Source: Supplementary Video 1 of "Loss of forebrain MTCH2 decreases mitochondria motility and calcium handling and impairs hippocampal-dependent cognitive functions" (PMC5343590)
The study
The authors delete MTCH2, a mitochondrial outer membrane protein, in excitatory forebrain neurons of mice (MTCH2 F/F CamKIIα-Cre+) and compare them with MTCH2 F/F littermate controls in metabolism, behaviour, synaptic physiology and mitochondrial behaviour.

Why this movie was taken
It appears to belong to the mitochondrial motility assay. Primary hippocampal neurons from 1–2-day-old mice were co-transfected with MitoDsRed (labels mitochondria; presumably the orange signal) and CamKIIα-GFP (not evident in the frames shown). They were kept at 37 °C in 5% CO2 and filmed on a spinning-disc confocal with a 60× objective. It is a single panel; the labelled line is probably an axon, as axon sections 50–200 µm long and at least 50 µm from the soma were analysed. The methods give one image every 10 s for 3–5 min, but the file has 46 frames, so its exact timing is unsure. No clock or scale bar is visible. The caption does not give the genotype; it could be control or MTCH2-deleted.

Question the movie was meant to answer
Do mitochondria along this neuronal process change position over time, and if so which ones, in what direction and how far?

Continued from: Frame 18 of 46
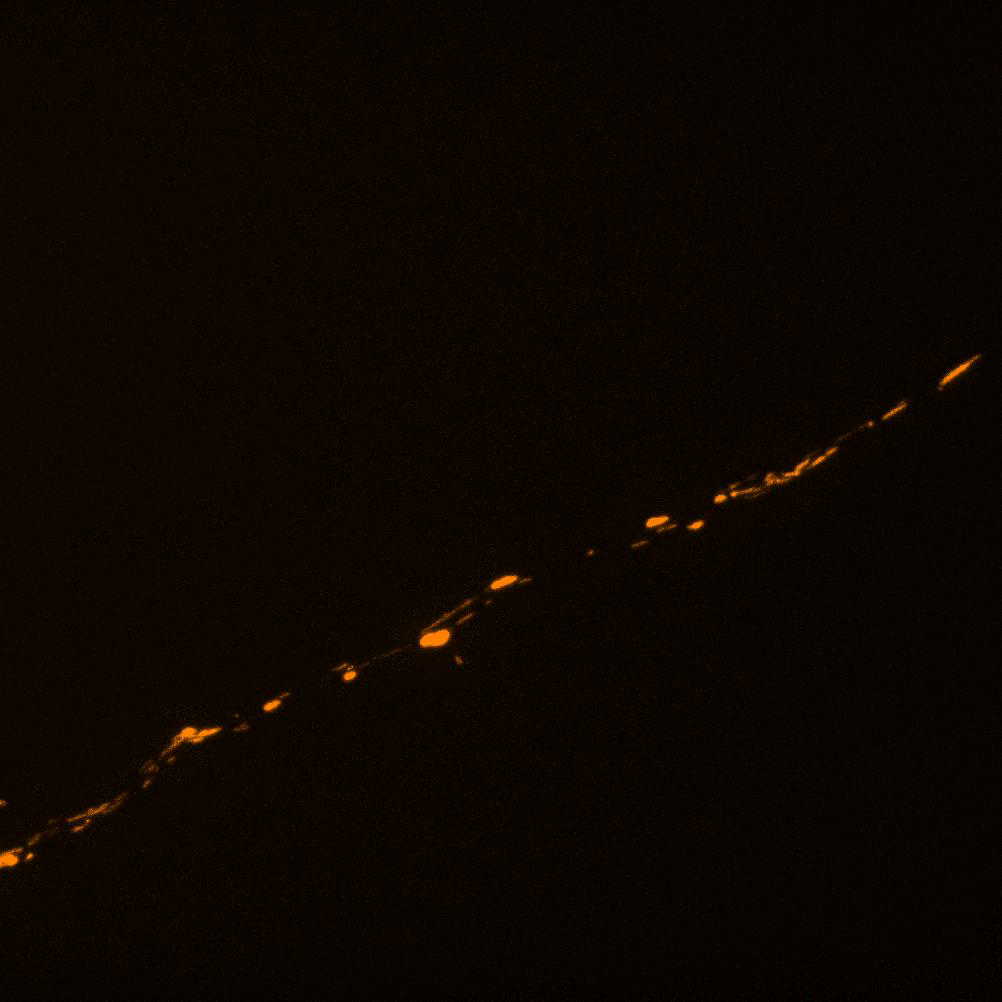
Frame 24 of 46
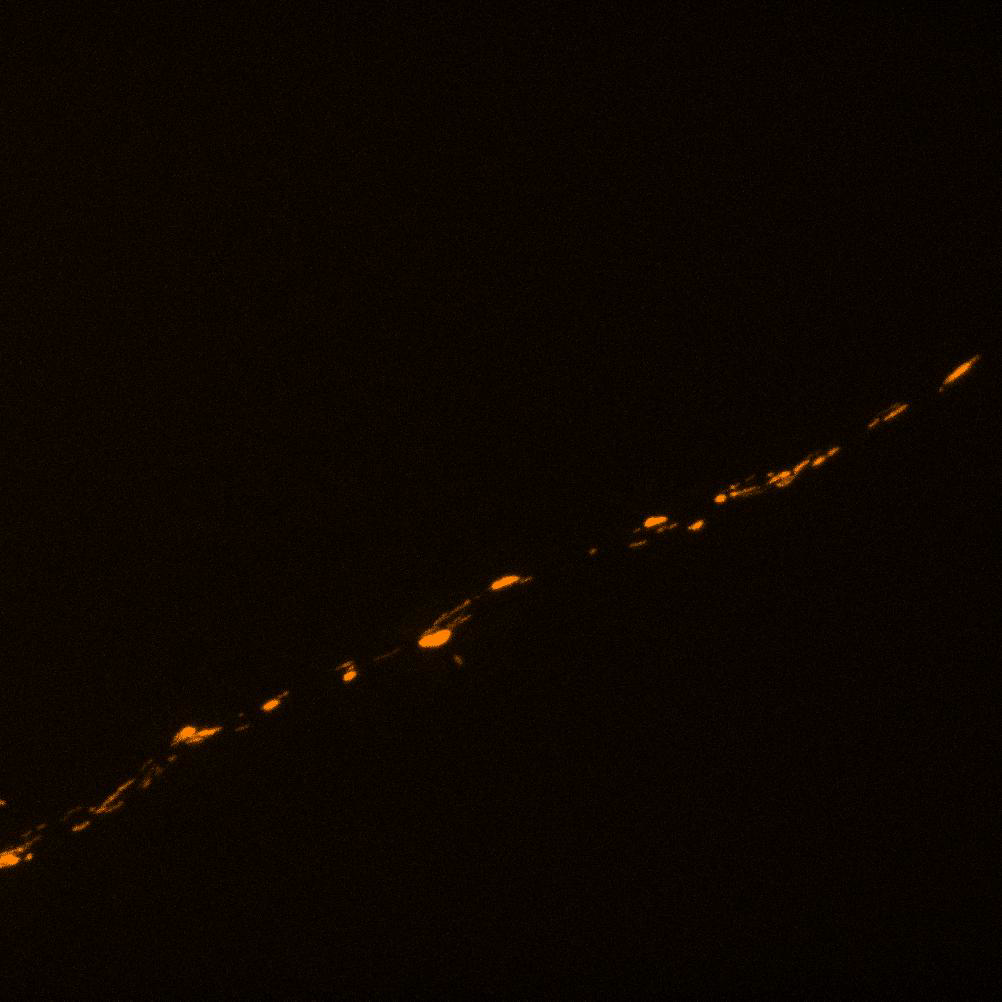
The neuron withdraws the tail from the irregular body near one end, while the body itself and its larger neighbours stay anchored. The tail thins, separates into small pieces and is gone by the end. The body's total signal rose while the tail was present and is now back at its earlier level, so a visiting mitochondrion came and went rather than the body being emptied. Slender mitochondria farther out regroup, and one forms a long rod.

A short rod moves up beneath the outer small round mitochondrion. One frame later a rod lies in the gap toward the middle while another still sits beneath the outer one, so at least two mitochondria are in transit here. A run toward the middle is likely, but identities remain uncertain.

Near the far cluster, the faint thread disappears and a short rod lies close to the parked one. A stretched mitochondrion may have recoiled outward, but separate mitochondria moving apart would look similar. A small mitochondrion waits on the parked rod's outer side, then vanishes about when a thin strand appears along that rod, probably slipping in beside it. The cluster's strand also breaks into segments, so its apparent continuity was probably overlap rather than lasting fusion. The docked traveller has barely moved.

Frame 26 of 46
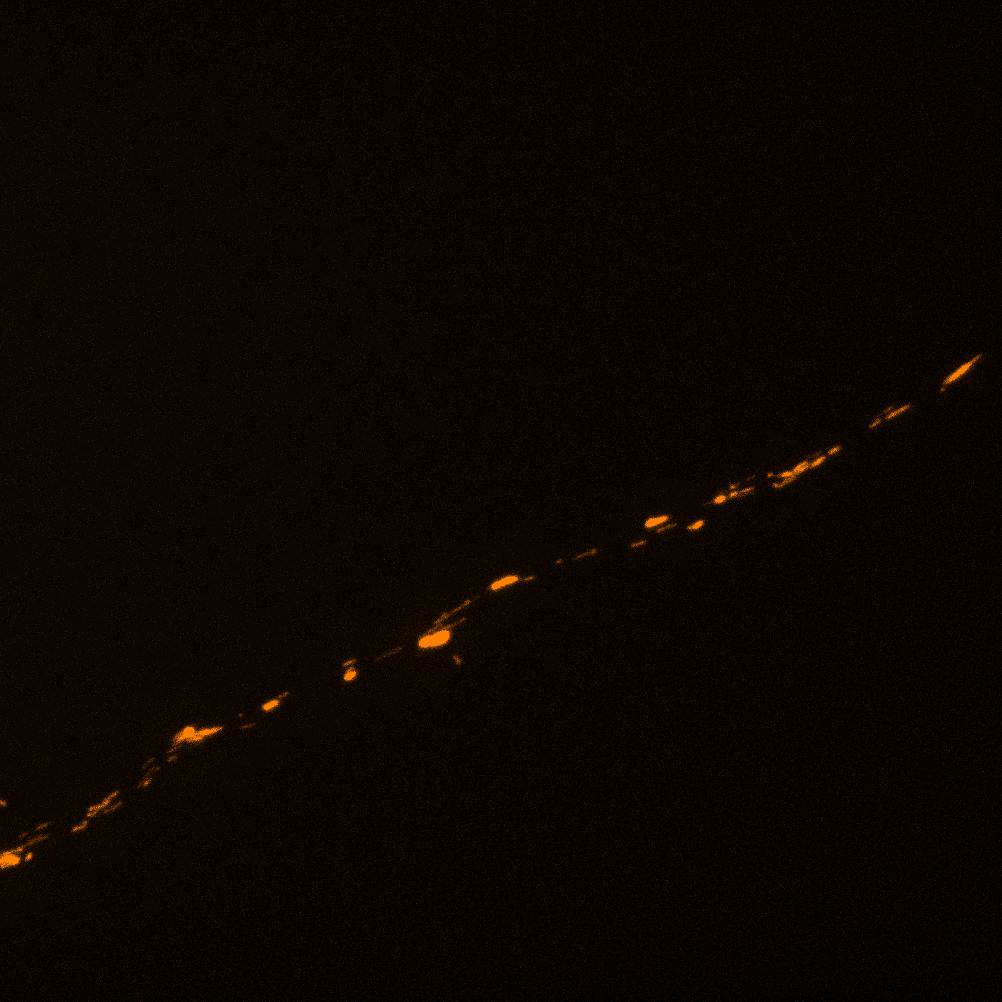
The neuron sends a slender mitochondrion from the body bordering the far cluster back toward the middle, across the sparse stretch. A faint piece at that body's central edge disappears as a spot appears in the gap. One frame later the spot is gone, and a thin rod reaches over the small round mitochondrion there, with a speck ahead. The small mitochondrion itself keeps its place, so a motor-driven run past a parked organelle is the simplest reading, and the speck is either the leading tip of a stretched traveller or a second one. The slender rods beneath the body hardly move, so release is selective.

The far cluster separates into two groups as its connecting strand shortens, and a thin tip appears on its central side, probably because members slid apart. Beyond the irregular body, the long rod breaks up and its pieces regroup closer together. That rod was therefore probably aligned or overlapping mitochondria, not one stable organelle. The large bodies remain anchored.

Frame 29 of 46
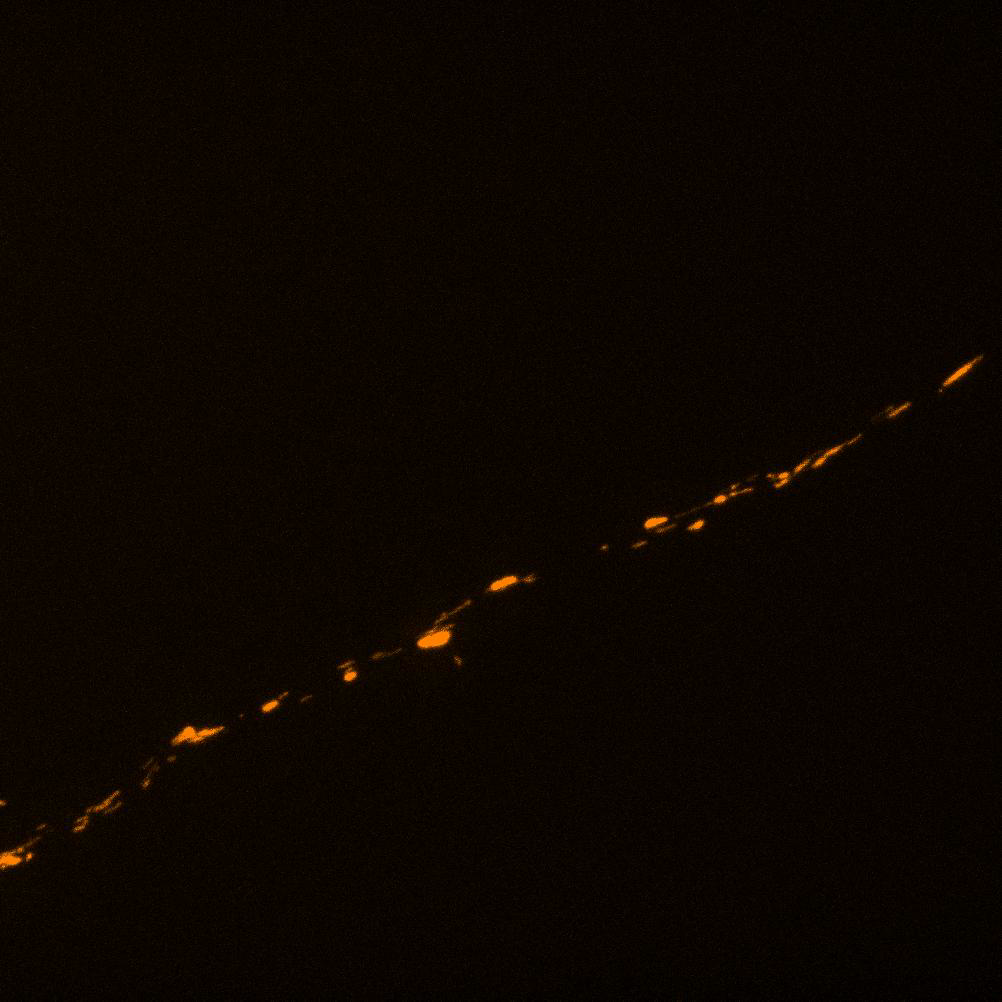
The neuron reverses a short excursion in the sparse stretch, so the inward run I proposed at frame 26 was not sustained. The speck is gone and the thin rod is back on the far-cluster side of the small round mitochondrion, which has still not moved. One frame later the small mitochondrion itself has jumped toward the far cluster by about its own diameter and touches the rod; the rod then disappears and the small one stays at its new place. The returning mitochondrion probably tugged its parked neighbour through a brief tether, so anchoring there yields to a pull; independent motor activity on the small one is also possible.

A faint thread extends from the cluster's central side over several frames until it nearly reaches the next large body. A motor is probably drawing out or sliding a thin mitochondrion. At the cluster's outer side, the short rod leaves the parked one, moves inward and becomes continuous with the cluster's strand, through overlap or contact.

Near the irregular body, a faint rod vanishes and another appears beyond the outer small round mitochondrion, probably the same one travelling toward the middle. The rod docked at the largest body shortens against it and is hardly distinct now. The large bodies stay anchored.

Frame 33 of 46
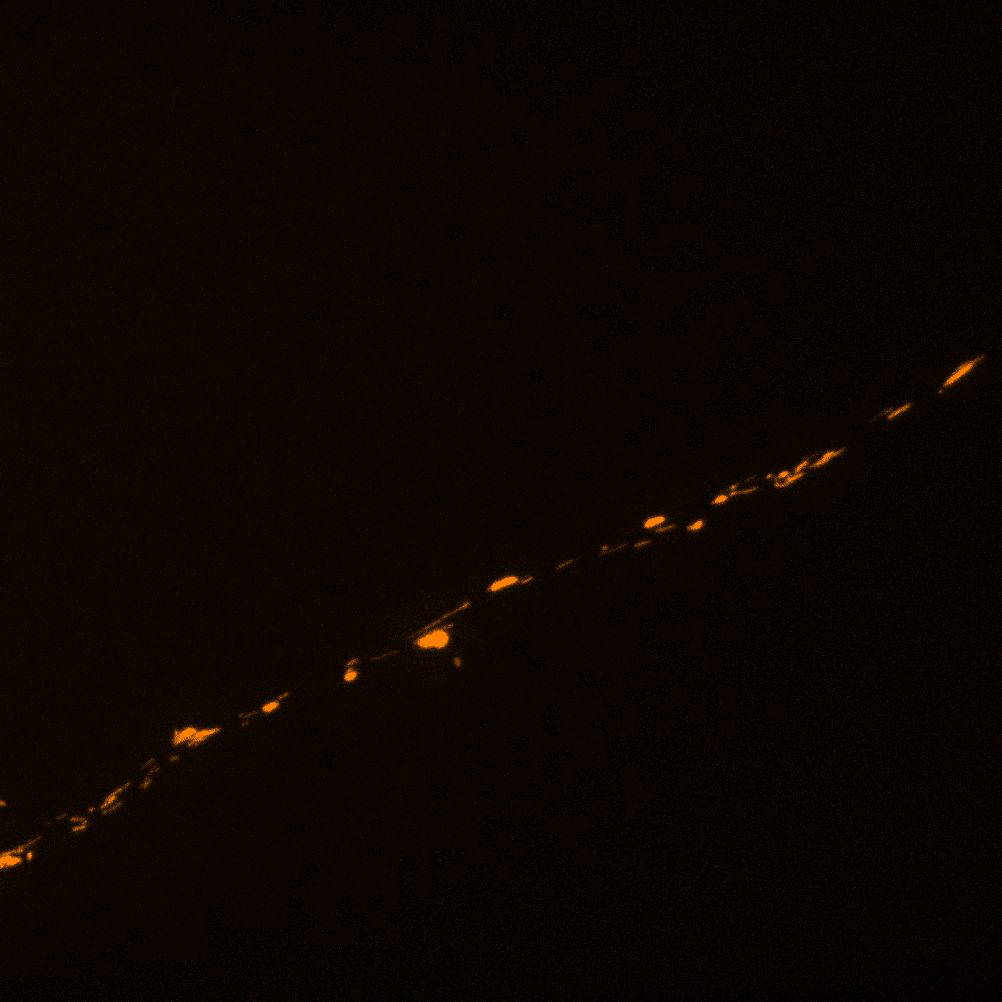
The neuron launches slender mitochondria from the central body into the sparse stretch, heading for the far cluster. A thread on that body's outer side lengthens, and one frame later two rods lie in the stretch: one just beyond the body, the other already past the small parked mitochondrion. The farther one may be a runner crossing from the largest body, since faint signals beside that body, then beside the central body, then here, are spaced by equal steps much like those of the bright runner early on. The nearer rod could have left the central body at the same time, through re-engaged motors or fission of a stretched mitochondrion. Which of them made the thread cannot be settled.

The thread drawn from the cluster toward the next body vanishes within one frame, so it was a brief excursion or rapid passage. At the outer edge, the short rod separates outward for one frame and then rejoins the cluster's edge, so its continuity with the strand was probably contact, not lasting fusion.

Near the opposite end, a rod creeps from the outer small round mitochondrion to the inner one over several frames, supporting the run toward the middle. The large bodies remain anchored.

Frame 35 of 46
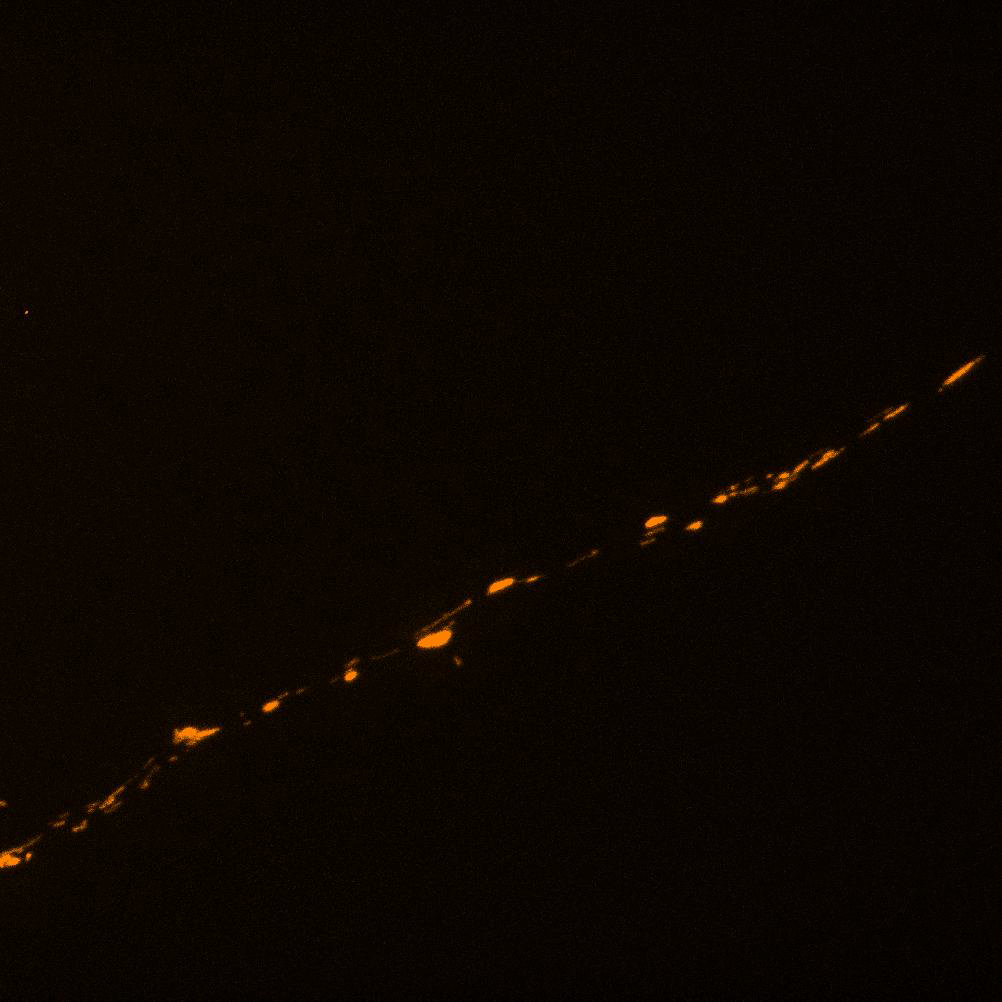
The neuron brings the newly launched mitochondrion up to the small parked one in the sparse stretch, but the run stops there. The rod moves outward and lines up with the small mitochondrion as a thread with a bright tip, the tip being the small mitochondrion itself. One frame later, tip and thread shift back together by about the tip's diameter, while the neighbouring large bodies stay put. That returns the small mitochondrion to the place it held before its displacement after frame 26. A shared step suggests end-to-end tethering under a pull toward the central body, and does not establish fusion. The faint rod just ahead disappears while a thread reaches past the next body, so it probably ran on; the threads under that body then sit closer to the middle. A spot beyond the largest body, followed by a one-frame brightening outside the central body, may be a further mitochondrion heading the same way.

Near the far end, the parked rod thickens, then thins as a short rod emerges on its inner side, probably another inward passage, though arrival from the cluster is possible. In the gap between the two small round mitochondria, two faint pieces appear as signal next to the irregular body shrinks, consistent with further traffic toward the middle.

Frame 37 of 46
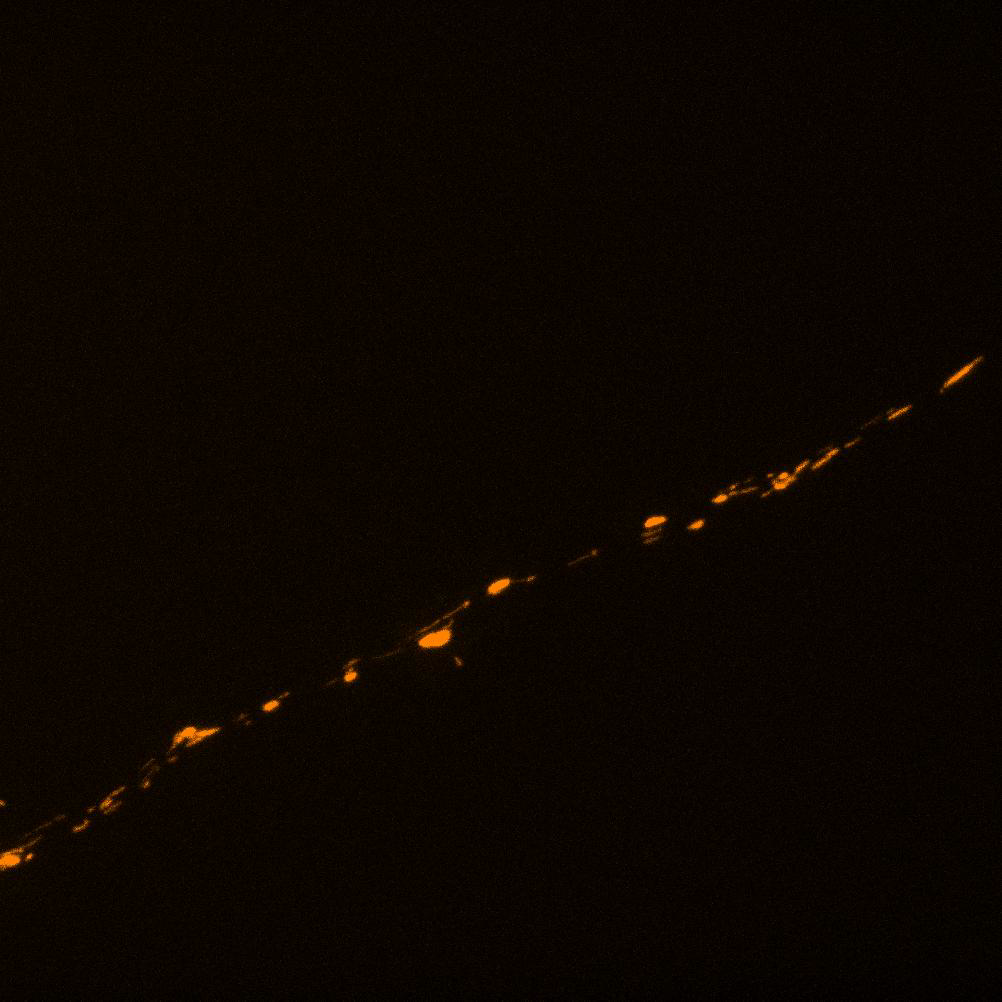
The neuron keeps exchanging slender mitochondria at the far cluster, where arrival is followed at once by departure or rebound. The short rod inside the parked one vanishes as the cluster's outer rod thickens, supporting inward passage. One frame later that rod thins and a short rod projects from the cluster's outer edge. The newcomer may have stepped back as opposing motors engaged, or displaced or passed another mitochondrion leaving; overlap hides which.

Traffic toward the middle also continues on the other side. The faint piece beside the inner small round mitochondrion disappears as a spot appears near the largest body; the spot is then lost, probably by overlapping that group, while another faint piece takes up the first one's place.

In the sparse stretch, the tipped thread now stays put, so the launched mitochondrion remains stalled against its small neighbour. The irregular body opens into an arch, consistent with a loose group, while the other large bodies stay anchored.

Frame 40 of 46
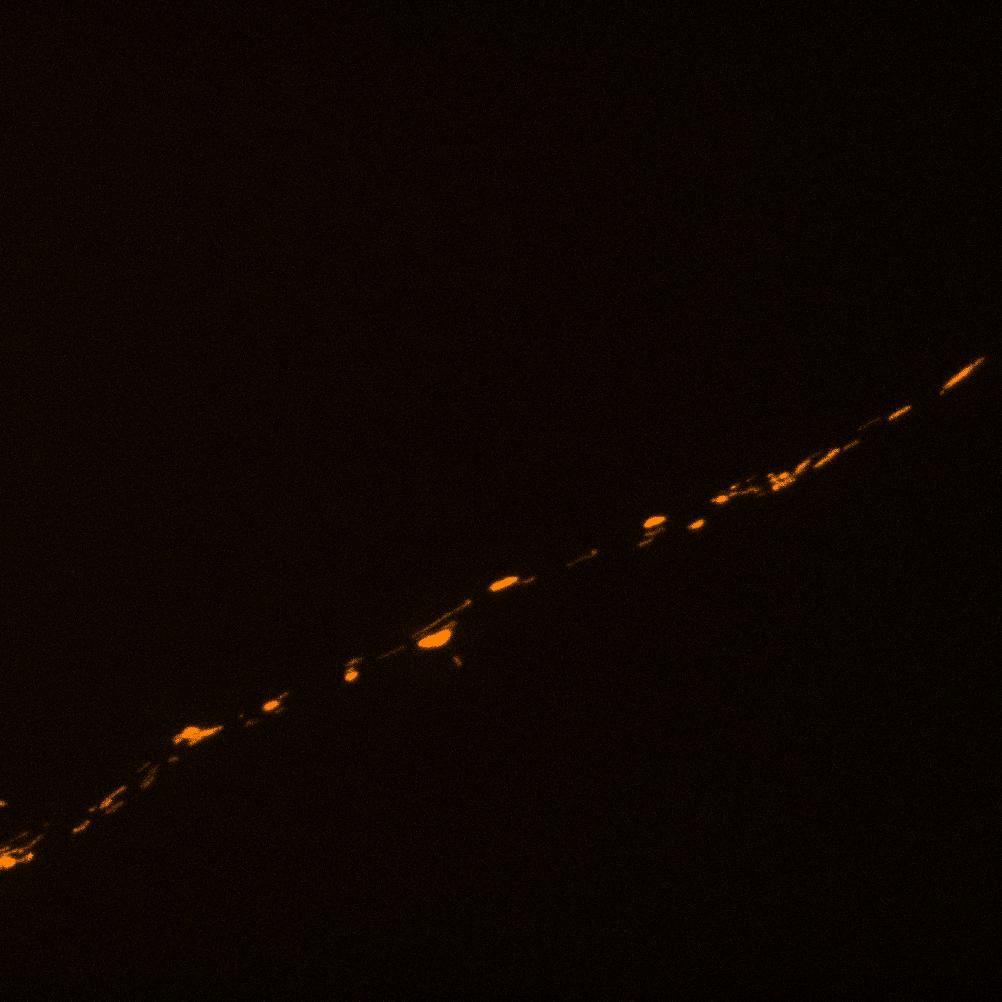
The neuron mostly rearranges mitochondria at parked sites in this interval, with one probable fast passage. The thread stalled against the small mitochondrion in the sparse stretch nearly doubles its signal for a single frame, and one frame later a short rod lies for one frame beside the small bright body next to the far cluster. A mitochondrion crossing over the stalled one would produce this, although the step is longer than those of the earlier runs and two unrelated ones cannot be excluded. The stalled thread itself does not move on.

The central body, briefly shorter and rounder, regains its former length over these frames. It probably tilted or was pressed by a neighbour, so "anchored" does not mean rigid.

In the far cluster, the bright core opens into several pieces, supporting a tight group over one swollen organelle. The short rod at its outer edge now stays put, so its step outward ended in a pause. At the irregular body, the arch closes again.

Beneath the outer small round mitochondrion a rod creeps toward the middle, while the faint piece beside the inner one disappears without a traceable arrival. At the opposite end, a faint thread vanishes as signal gathers around the body at the frame edge, probably by sliding away from the middle.

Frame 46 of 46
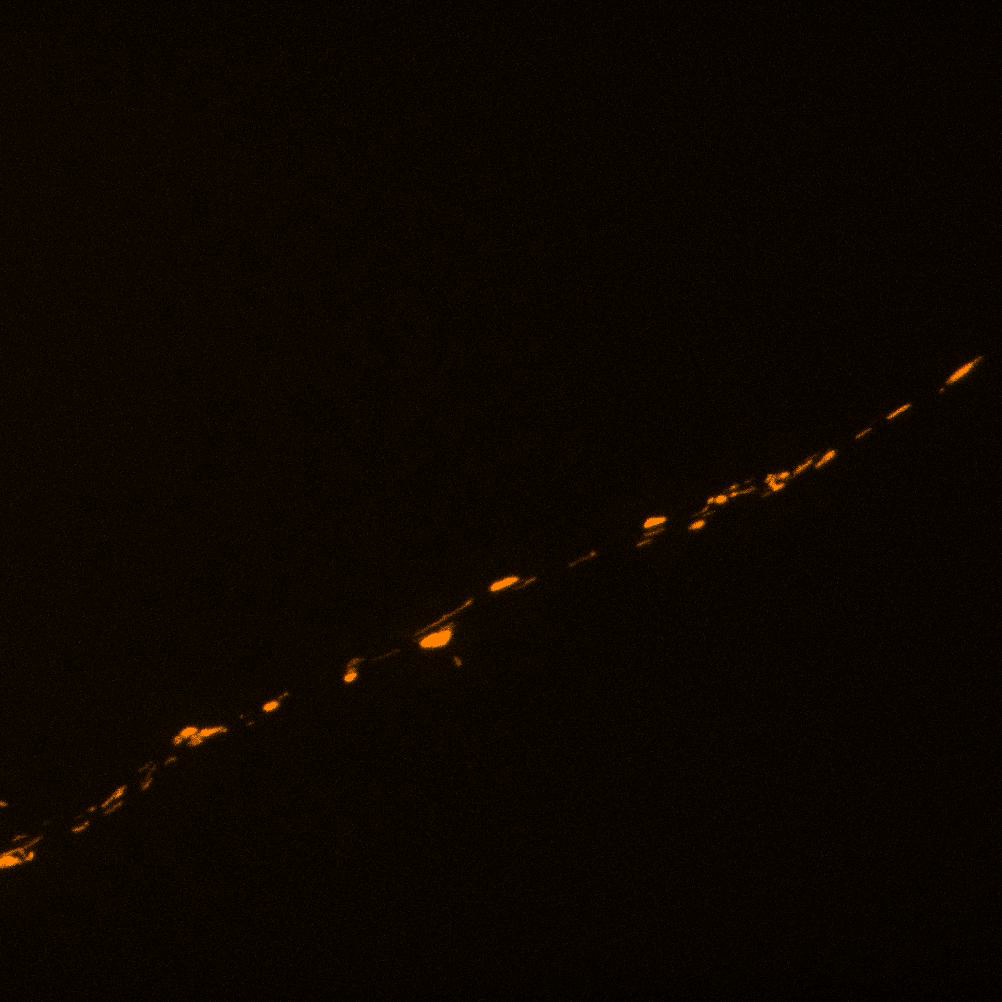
The neuron ends the recording with its large mitochondria still parked and a few slender ones in motion. The rod creeping beneath the outer small round mitochondrion crosses the gap toward the middle and reaches about the inner one, a slow run beside the faster ones seen before. In the sparse stretch, the tip of the stalled thread jumps outward for one frame and returns, so it is held but still pulled.

At the far cluster, a speck beyond the parked rod is followed one frame later by a spot at the cluster's outer edge. The short rod paused there then leaves its place, and a separate rod lies midway to the parked one. The speck probably ran in and the paused rod stepped outward, though rebound of the newcomer would look similar. A rod appears beneath the cluster's inner part for one frame, and a thin thread then extends from its central side toward the neighbouring body, repeating the excursion seen before frame 33.

The irregular body loosens into clearer lobes that still touch, again favouring a group.

Overall, this process shows a large anchored pool and a small mobile pool that combines a few long runs with many short, interrupted ones in both directions. Without the genotype or soma position, the movie alone cannot show what MTCH2 contributes or which direction is anterograde.

